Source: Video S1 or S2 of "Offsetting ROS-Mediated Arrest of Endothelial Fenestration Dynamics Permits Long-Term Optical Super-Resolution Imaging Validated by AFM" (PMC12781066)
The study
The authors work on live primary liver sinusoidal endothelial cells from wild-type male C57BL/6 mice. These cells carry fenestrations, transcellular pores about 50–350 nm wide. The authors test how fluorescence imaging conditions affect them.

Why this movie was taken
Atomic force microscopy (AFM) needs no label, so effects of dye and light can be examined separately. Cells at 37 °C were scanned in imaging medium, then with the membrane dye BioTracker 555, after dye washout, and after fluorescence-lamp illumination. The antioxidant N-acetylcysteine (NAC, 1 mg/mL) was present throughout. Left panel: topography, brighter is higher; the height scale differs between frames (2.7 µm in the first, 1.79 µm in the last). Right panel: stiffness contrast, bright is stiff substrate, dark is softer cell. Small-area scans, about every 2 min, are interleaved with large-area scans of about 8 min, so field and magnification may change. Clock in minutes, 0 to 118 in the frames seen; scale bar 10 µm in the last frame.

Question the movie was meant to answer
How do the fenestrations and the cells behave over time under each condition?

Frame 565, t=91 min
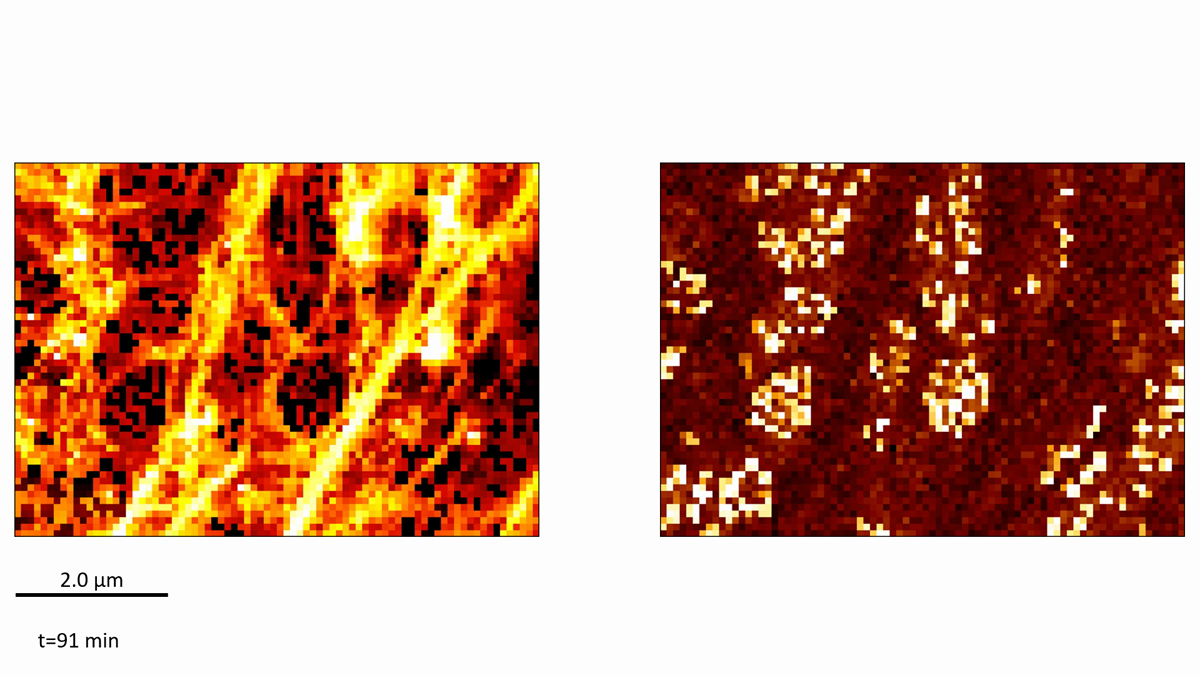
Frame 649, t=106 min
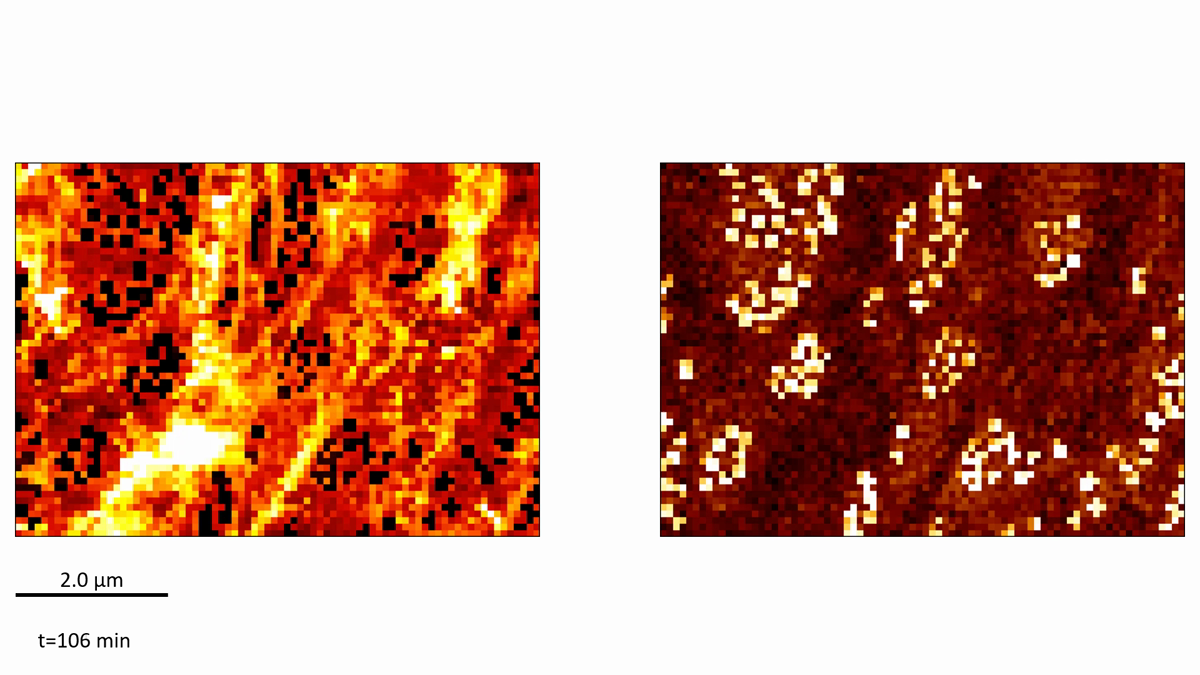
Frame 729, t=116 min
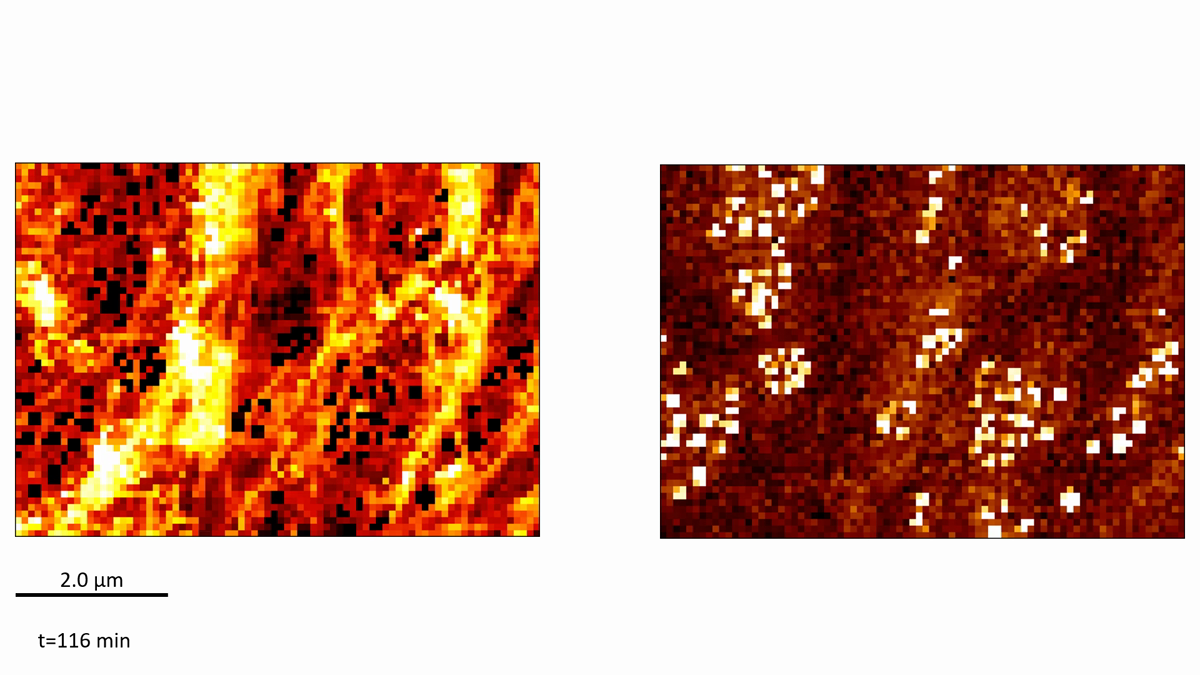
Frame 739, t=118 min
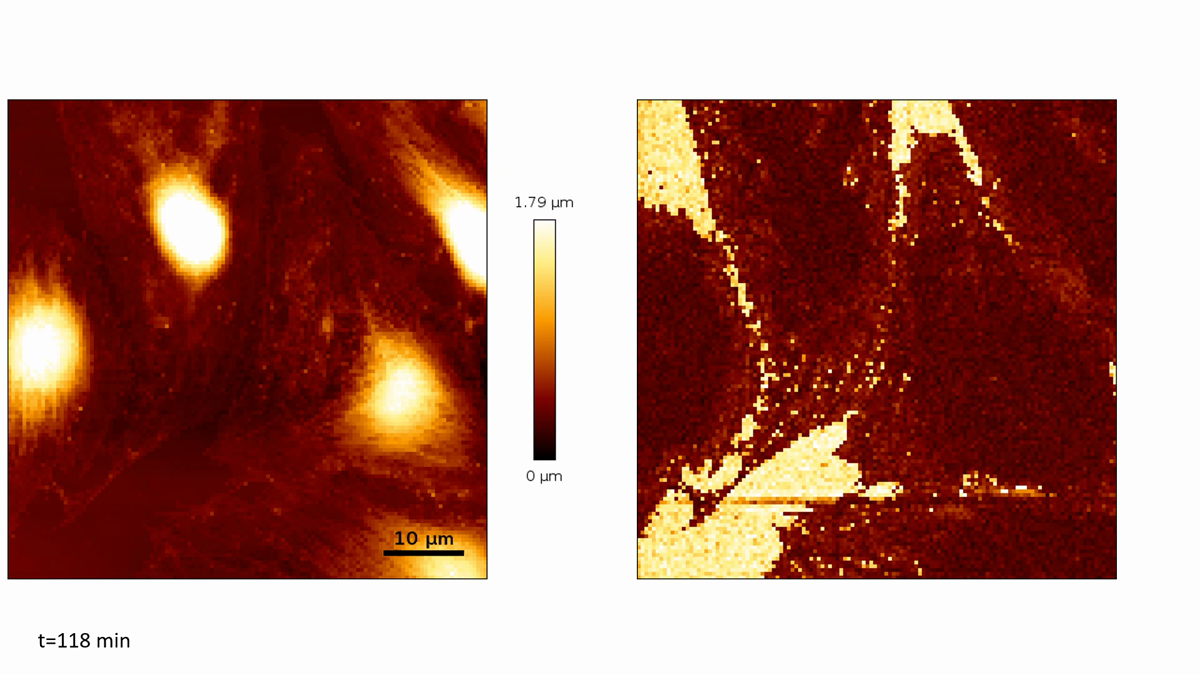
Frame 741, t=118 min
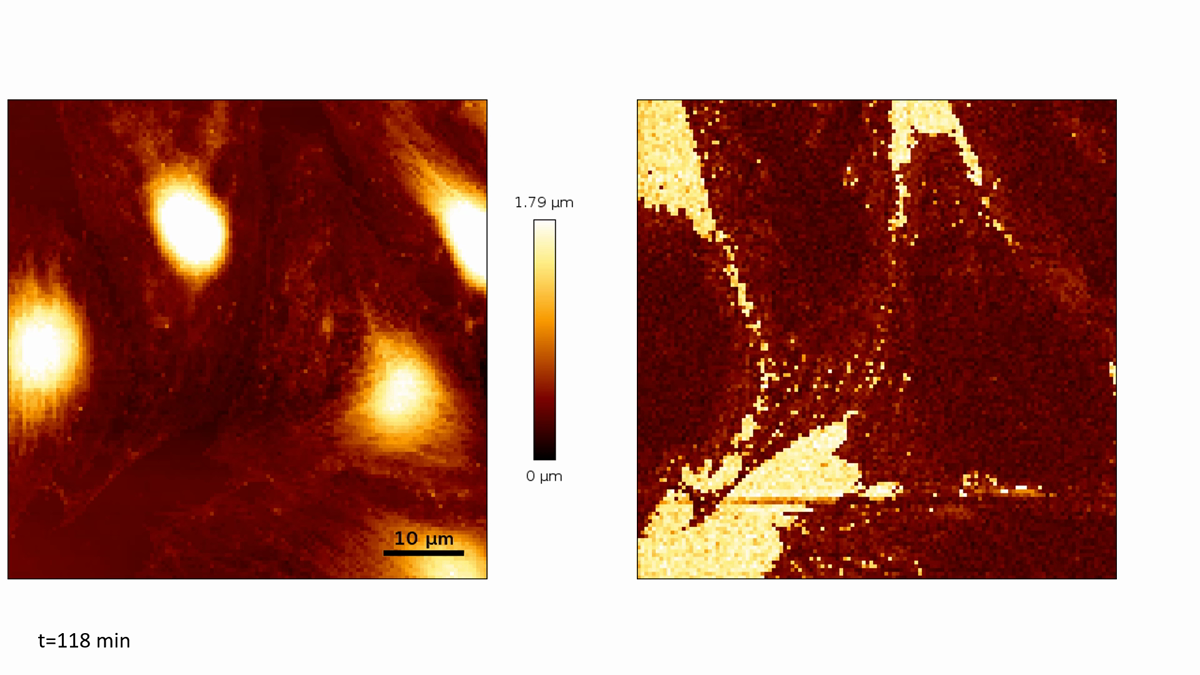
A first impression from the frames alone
Sieve plates appear in previously pore-poor sheet as the adjacent bundle is dismantled. Seen: the long diagonal ridge, continuous at 91 min, is short at 98 min and faint by 99-100 min. The sheet beside it, almost pore-free earlier, shows small clusters of stiff points matched by pits at 100-106 min. Known from other work: fenestrations sit in an actin-spectrin scaffold, and disrupting actin can raise their number. Inference: a tensed bundle may locally suppress perforation, and its removal may license a new plate. Other readings: existing pores slid in, or low sheet became easier to sample once the ridge had gone.

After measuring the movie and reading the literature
New pore patch forms as nearby ridge fades
In a living liver vessel cell a small patch of pores opened in about one and a half minutes beside a fading surface ridge, but new patches were just as common beside ridges that stayed or grew (20 of 102 fading, 24 of 104 steady, 20 of 95 growing sites), so loss of the ridge is not shown to be the trigger.

The test the first reader set went against the idea. New pore patches followed at 20 of 102 sites where a ridge faded, 24 of 104 where it stayed and 20 of 95 where it grew, over both patches of this movie and the other NAC movie. In the finding's own patch the counts are 4 of 29, 5 of 35 and 2 of 32.

The event itself is real, once. Fenestrations are pores through the liver endothelial cell, grouped in sieve plates within an actin-spectrin mesh. Ridge contrast peaks at 95 min and falls by about two thirds by 100-103 min, mostly in its upper half; a lower stub stays. On its right flank, stiff pore pixels go from 1 at 98 min to 18, 32 and 43 at 99, 100 and 103 min. The new cluster lies about half a micrometre from any earlier pore, while other pores lie about one pixel from theirs, so it did not slide in. It is a ring matched by pits and it persists. A second patch is not clearly new, and the flank had held 10-37 pore pixels at 80-90 min, so 'pore-poor' was brief.

Evidence points both ways on this one ridge. Right-flank pores follow it inversely (rho -0.87 with the ridge leading by one scan), but scan-to-scan changes do not, and its left flank kept its plate while the ridge was strongest. A pixel-based test is null at one scan and positive with wider windows in this patch (p=0.007), but not without the event (p=0.13); patch 1 (p=0.18) and the other movie (p=0.07) lean the same way. My site finder did not list the 99 min plate as a hit; adding it would give 21 of 103. So a weak or bundle-specific effect remains possible.

Seen: one plate, one fading ridge. Untested: that the ridge is actin, that it carries tension, that light 12 min earlier mattered, and any cause.

The source text read and the AFM figures viewed report pore motion and softening, not this. The biology is in print: relaxed fibres border new plates after myosin or ROCK inhibition, and thick fibres disable fenestrations; live AFM showed new plates with cytoskeletal change. What is left is minute-scale timing at a single site.

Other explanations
1. Local release: bundle weakening lets thin sheet perforate. For: right-flank pores and ridge anticorrelate (rho -0.77, -0.87 with ridge leading by one scan), and pores fell as the ridge grew; literature makes it plausible. Against: counts 20/102 v 24/104 v 20/95; first differences rho 0.005, p=0.98; left flank unaffected. About 0.12. 
2. Existing pores slid in. Against: 6.1 px gap, no matching drift. About 0.03. 
3. Sampling: low sheet became easier to resolve. For: pore occupancy is 0.022 on ridges and 0.16 from about 0.6 µm out, and the colour scale may differ per scan. Against: the flank was already low at 96-98 min (251-253; field median 294-300) without pits and gained them at similar height, 245-276. About 0.06. 
4. Re-opening of a latent plate. For: sub-threshold stiffness at the site rose from 100 to 111-122 at 96-99 min, small and shared with neighbouring sheet; re-opening is published. This is a form of the best explanation; 1-2 min sampling cannot separate it. 
5. Delayed effect of the first illumination. Softening after light is published; no unilluminated twin of this patch. Against a general effect of light on births: none measured here. Cannot be excluded; about 0.04 as sole cause.

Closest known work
Nearest: PMC9456121 (opened by passages): thickened actin fibres raise cell height, 'disabling the formation of fenestrations'; after Y27632 or blebbistatin, rounded relaxed fibres become boundaries of new plates, though blebbistatin did not change porosity and MLCK inhibition removes fenestrations. Same: relaxing fibres goes with new plates. Different: drugged cells, endpoint SEM/SIM. 
PMC5554186 (opened by passages): same AFM method, live mouse LSEC; cells with thick stress fibres less fenestrated; cytoskeletal change leads to new plates without drugs; a new plate 2 min after cytochalasin B. Different: no timing of one bundle against pore count. 
PMC7311612 (opened by passages): fenestrae form de novo, close, re-open, migrate; most last under 20 min. 
PMC8473804 (opened by passages): review; actin disruptors rapidly induce fenestrations. 
PMC5490010 (abstract opening only): actomyosin cable limits much larger tunnels. 
Left as new: only the minute-scale timing of one undrugged ridge and one plate, n = 1.

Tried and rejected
General link between ridge loss and new patches: rejected at the size tested, 20/102 fading v 24/104 steady v 20/95 growing. One-scan pixel test null. Eighteen combinations of smoothing, ridge window and appearance window in patch 2: nominal p<0.05 in all nine with the two-scan appearance window and at most borderline otherwise; not significant without the event. Because windows were varied and neighbouring scans are not independent, these p values are optimistic. Translation (rejected). Second illumination as trigger of the 99 min plate (rejected). Tip or height sampling as whole cause (unlikely).

